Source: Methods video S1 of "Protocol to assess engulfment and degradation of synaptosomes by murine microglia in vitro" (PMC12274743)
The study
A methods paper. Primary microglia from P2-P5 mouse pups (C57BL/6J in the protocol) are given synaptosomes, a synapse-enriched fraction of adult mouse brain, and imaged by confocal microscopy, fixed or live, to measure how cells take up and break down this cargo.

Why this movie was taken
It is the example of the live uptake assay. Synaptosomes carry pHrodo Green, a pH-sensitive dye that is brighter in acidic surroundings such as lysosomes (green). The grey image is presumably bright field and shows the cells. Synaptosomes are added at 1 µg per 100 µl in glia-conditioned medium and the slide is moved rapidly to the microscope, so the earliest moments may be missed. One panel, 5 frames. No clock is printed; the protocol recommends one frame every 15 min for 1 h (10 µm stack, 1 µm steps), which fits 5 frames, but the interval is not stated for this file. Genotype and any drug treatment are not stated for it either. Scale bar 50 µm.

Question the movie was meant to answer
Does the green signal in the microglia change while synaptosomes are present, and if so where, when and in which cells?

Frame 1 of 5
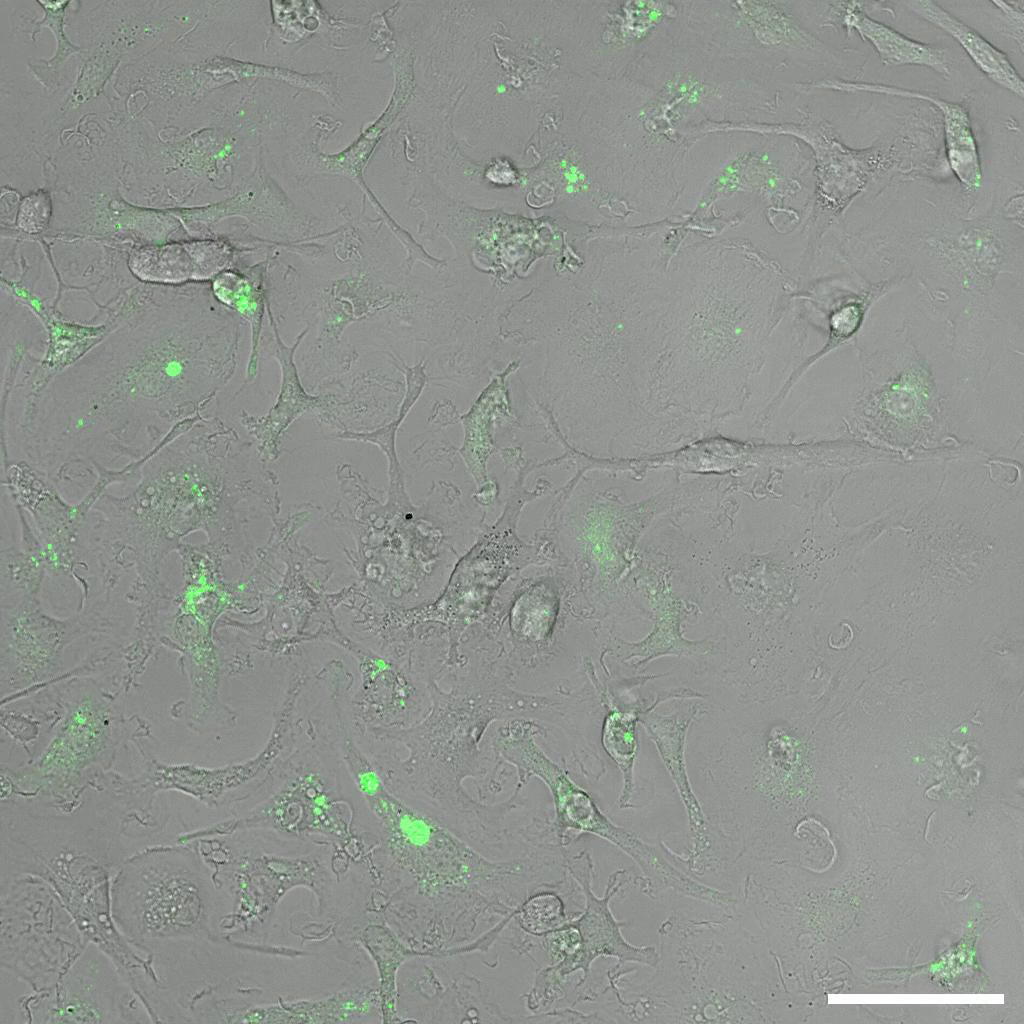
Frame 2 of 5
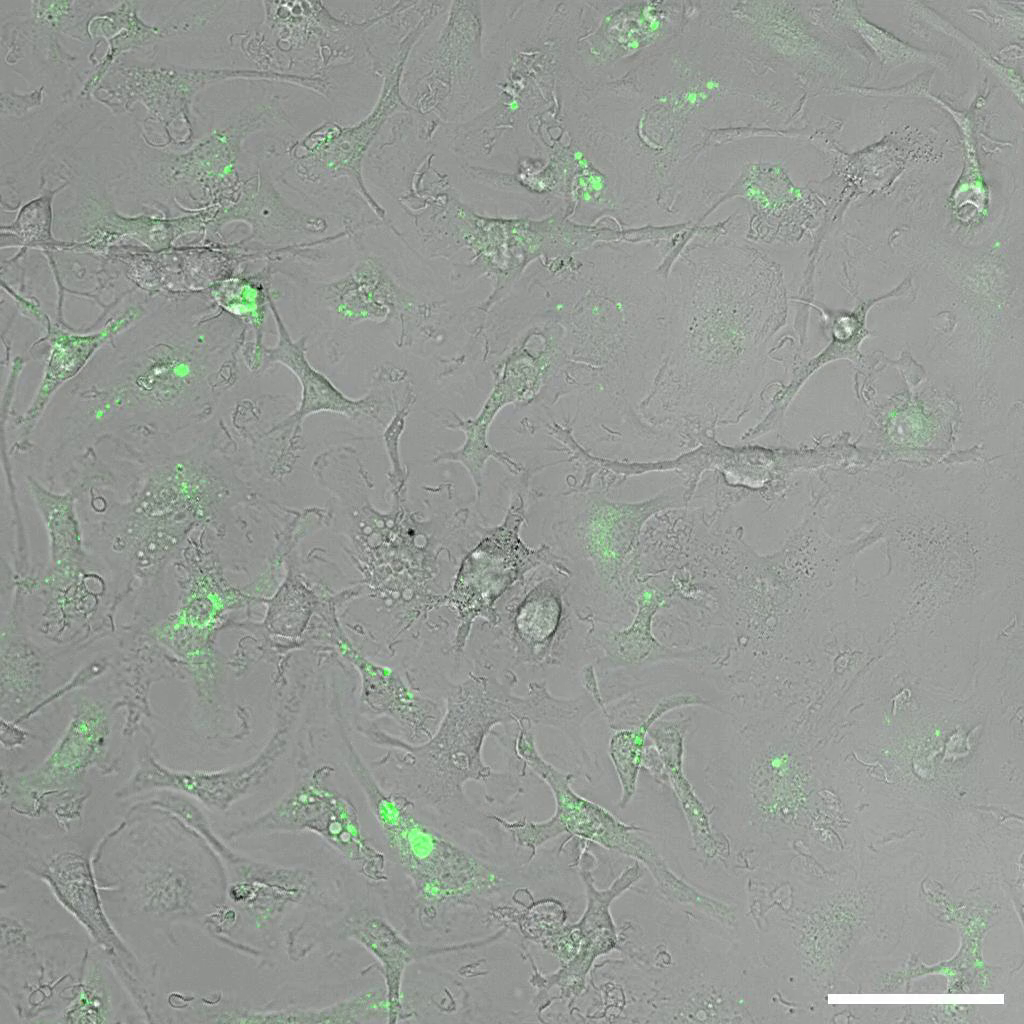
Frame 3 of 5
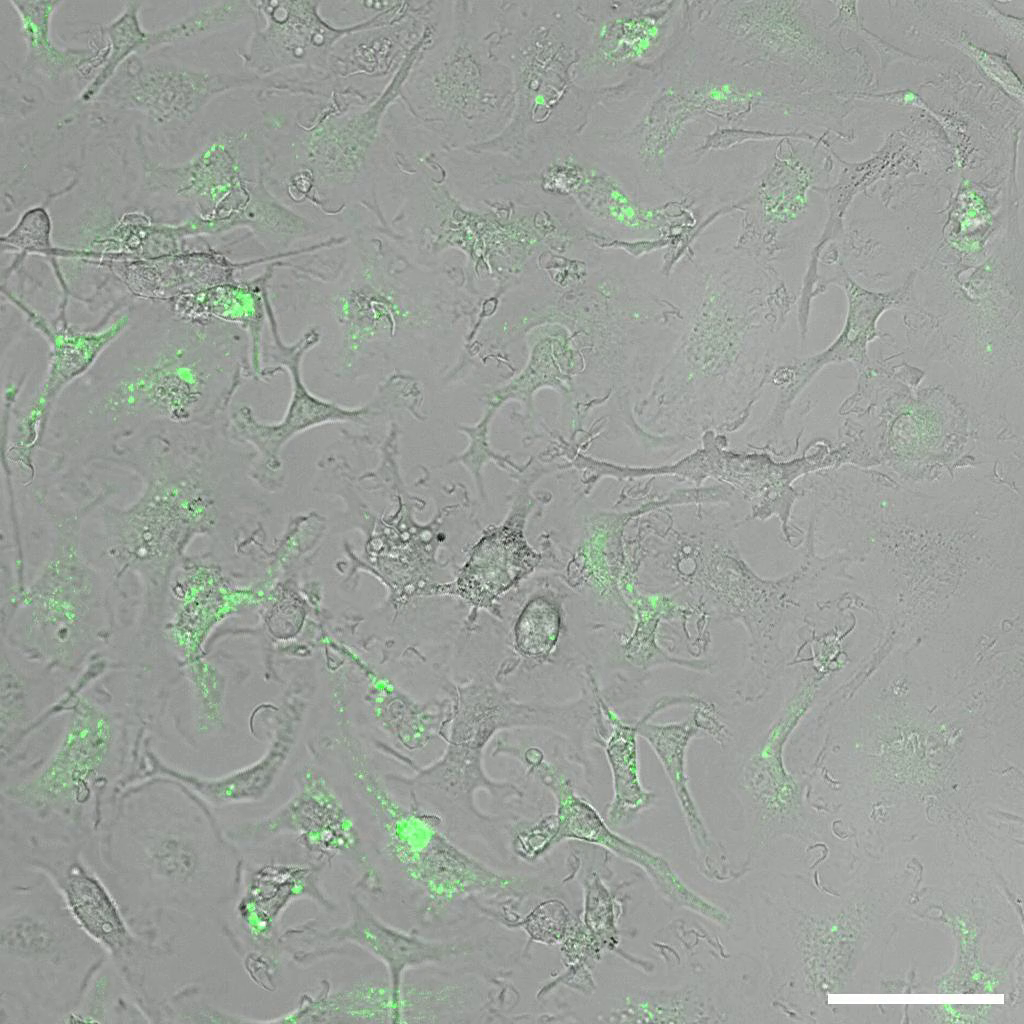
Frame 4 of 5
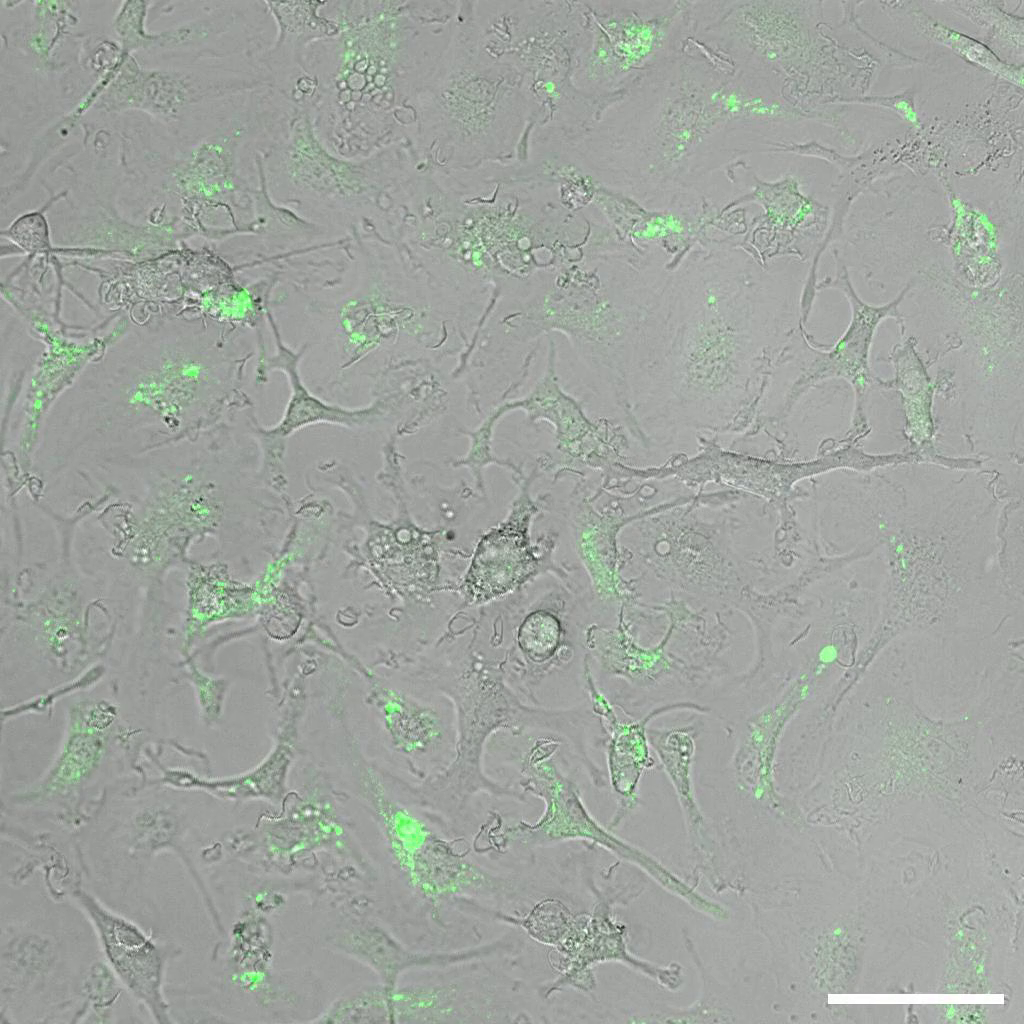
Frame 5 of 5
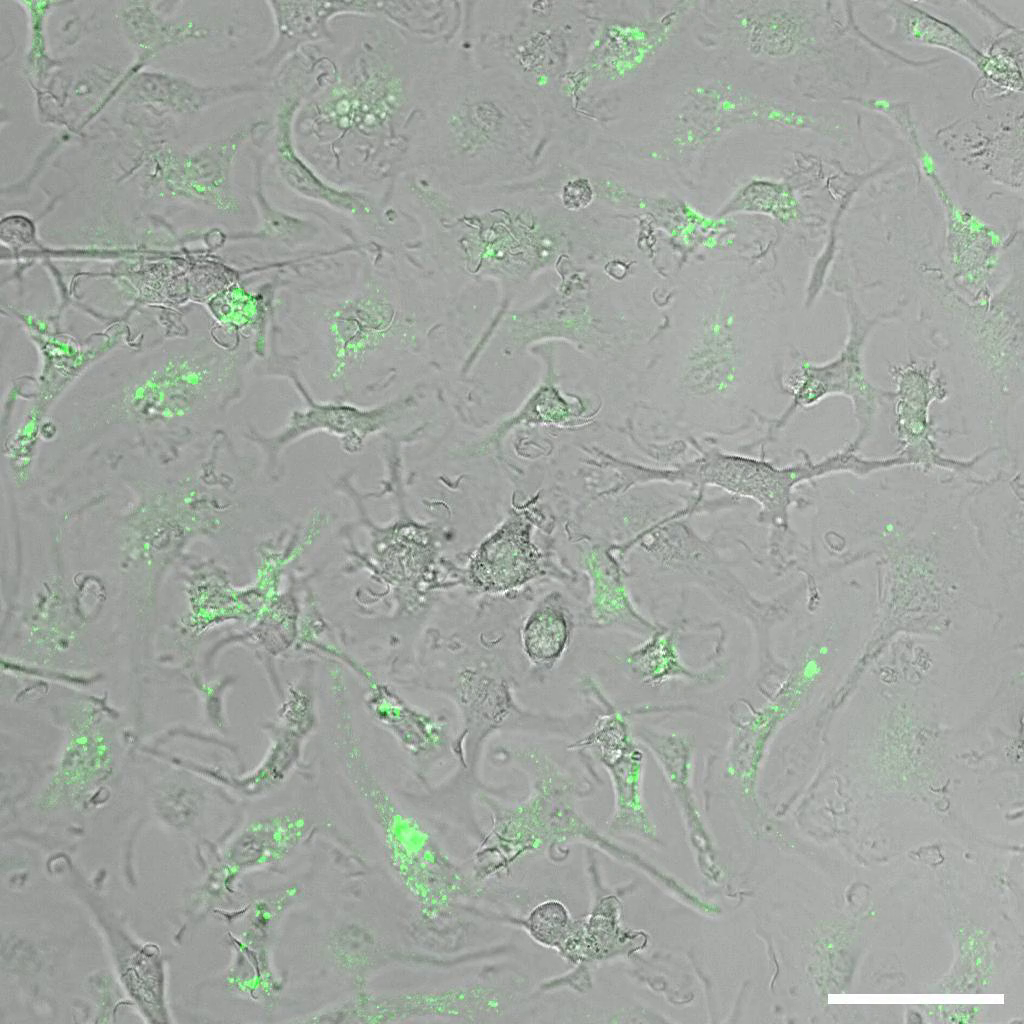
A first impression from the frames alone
A large acidic body at a process tip that had been ruffled. Seen: the tip is ruffled in frame 3, carries an intense body about 4 µm across in frame 4, and in frame 5 the body is smaller and lobed with a small one beyond it. Puncta line the process. Known: phagosome maturation is usually accompanied by movement toward the cell centre. Inference: acidification may be completed locally where an aggregate was captured, implying lysosomes or proton pumps are available far from the nucleus. Outward transport is the alternative.

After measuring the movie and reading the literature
A bright clump appears at a microglial tip
In one cell of this five-frame movie a green body about 4–5 µm wide appears, between two frames, at the far end of a stretched microglial cell where the membrane had been folded; where it was taken up and where it became acidic cannot be told from this recording.

The decisive tests cannot be run on this recording: there is no pH-insensitive cargo label, no lysosome or membrane marker, and frames are nominally 15 min apart. So where the cargo was taken up, and where it became acidic, stays untested.

What is seen, in 1 of 1 tip followed in detail, is clear. A microglial cell stretches out and by frame 3 ends in a knot of folds and round vacuoles with little green (means 10-13). In frame 4 a round, partly saturated body 4.4 µm wide with core mean 89 sits there, about 35 µm from the estimated nucleus; tip signal is up 3.5-fold. In frame 5 it is lobed, has a 2 µm satellite and lies about 6.7 µm closer to the cell body. It did not measurably shrink.

How unusual is it? Of 16 large bright bodies in frame 4, three had no clear green nearby one frame earlier, and only this one is at a long process tip. At least two other folded edges gave no such body, by eye. Inward movement is not a rule either: of two other process bodies followed, one approached a perinuclear mass from about 19 to 12 µm, while the other stayed about 38 µm out and was then replaced by two bodies, one farther and one nearer.

The inference that acidification was completed locally is therefore possible, not shown. No frame 3 body has a fifth of the later summed signal, which disfavours simple arrival, but display clipping, merging of puncta and focus leave it open. The background-level surround in frame 4 would also suit a clump outside, although the paper's inhibitor controls argue against bright bound cargo. Distal acidic organelles would need no special explanation: puncta already line this process in frame 3, and labelled compartments occupy long processes in Fig. 4A and the degradation movie.

The source paper does not discuss tips in the passages read; all five numbered figures and the supplement were opened. The nearest paper opened shows zebrafish phagosomes forming at branch tips and moving to the soma, where lysosomes fuse with them. Only acidity before transport would be new.

Best reading (about 50%): uptake at a folded tip with brightening there or nearby. A fast two-colour movie with LAMP1 would decide; modest interest.

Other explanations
1. Arrival along the process, including merging of puncta (about 18%). For: puncta line the process; 15 min is ample; a 2.5 µm bright body lay near the cell body in frame 2; in another cell, bodies after frame 4 lie both farther and nearer, so outward movement is possible. Against: no frame 3 body has a fifth of the later summed signal and total green in the cell box rose; clipping prevents exclusion.
2. Bright clump or debris outside, on the tip (about 13%). For: it lies at the very end beside a membrane loop, its surround is at background, and the satellite stays near the old place. Against: in frame 5 the main body lies within the granular process outline; the paper expects no signal with cytochalasin D or bafilomycin.
3. Out of the imaged plane in frame 3, or dye concentration rather than pH (about 14%). For: the folded tip is probably raised; bright-field sharpness falls by about a third over the movie. Against: a 10 µm stack is recommended, though not stated for this file.
4. Extracellular acidic compartment, digestive exophagy (about 5%). For: known in primary microglia with large aggregates. Against: a 4-5 µm clump is small enough to engulf.

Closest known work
PMC9674339 (opened passages; zebrafish microglia in vivo) is nearest: phagosomes form at tips of branches averaging 20 µm and are carried to the cell body; lysosomes stay mostly in the soma and fuse after arrival (about 10 min), while Rab5 endosomes enter branches. Same: capture at a tip. Differs: living brain, dead neurons; pH was not seen to be measured in the passages read. Left as new: only the possibility that cargo turns acidic at the tip before transport, untested here.
PMC9512794 (opened passages; RAW264.7): faster centripetal phagosomes acidify and fuse with lysosomes faster; measured with a reference dye.
PMC12997214 (opened passages): primary microglia acidify sealed extracellular spaces on large amyloid aggregates.
PMC4752818 (search abstract only): dynein clusters drive phagosomes toward lysosomes.
PMC4813320 (search abstract only): macrophage lysosomal synapse on aggregated LDL.

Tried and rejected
Drift as the cause of displacement: only a few px. Relocation of one existing body: none bright enough in frame 3, subject to clipping. Bright-field ring as proof of enclosure: similar at other spots. Shrinkage: within threshold error. Green surround and texture as a test of inside or outside: not decisive. Round bodies in the second movie: detected, none followed from a ruffled tip. Inward movement as a general rule: contradicted by a second process body. My first report's 55% and its stress on inward movement were lowered for this. Two last literature searches were refused, so the check on pH of peripheral lysosomes is incomplete.

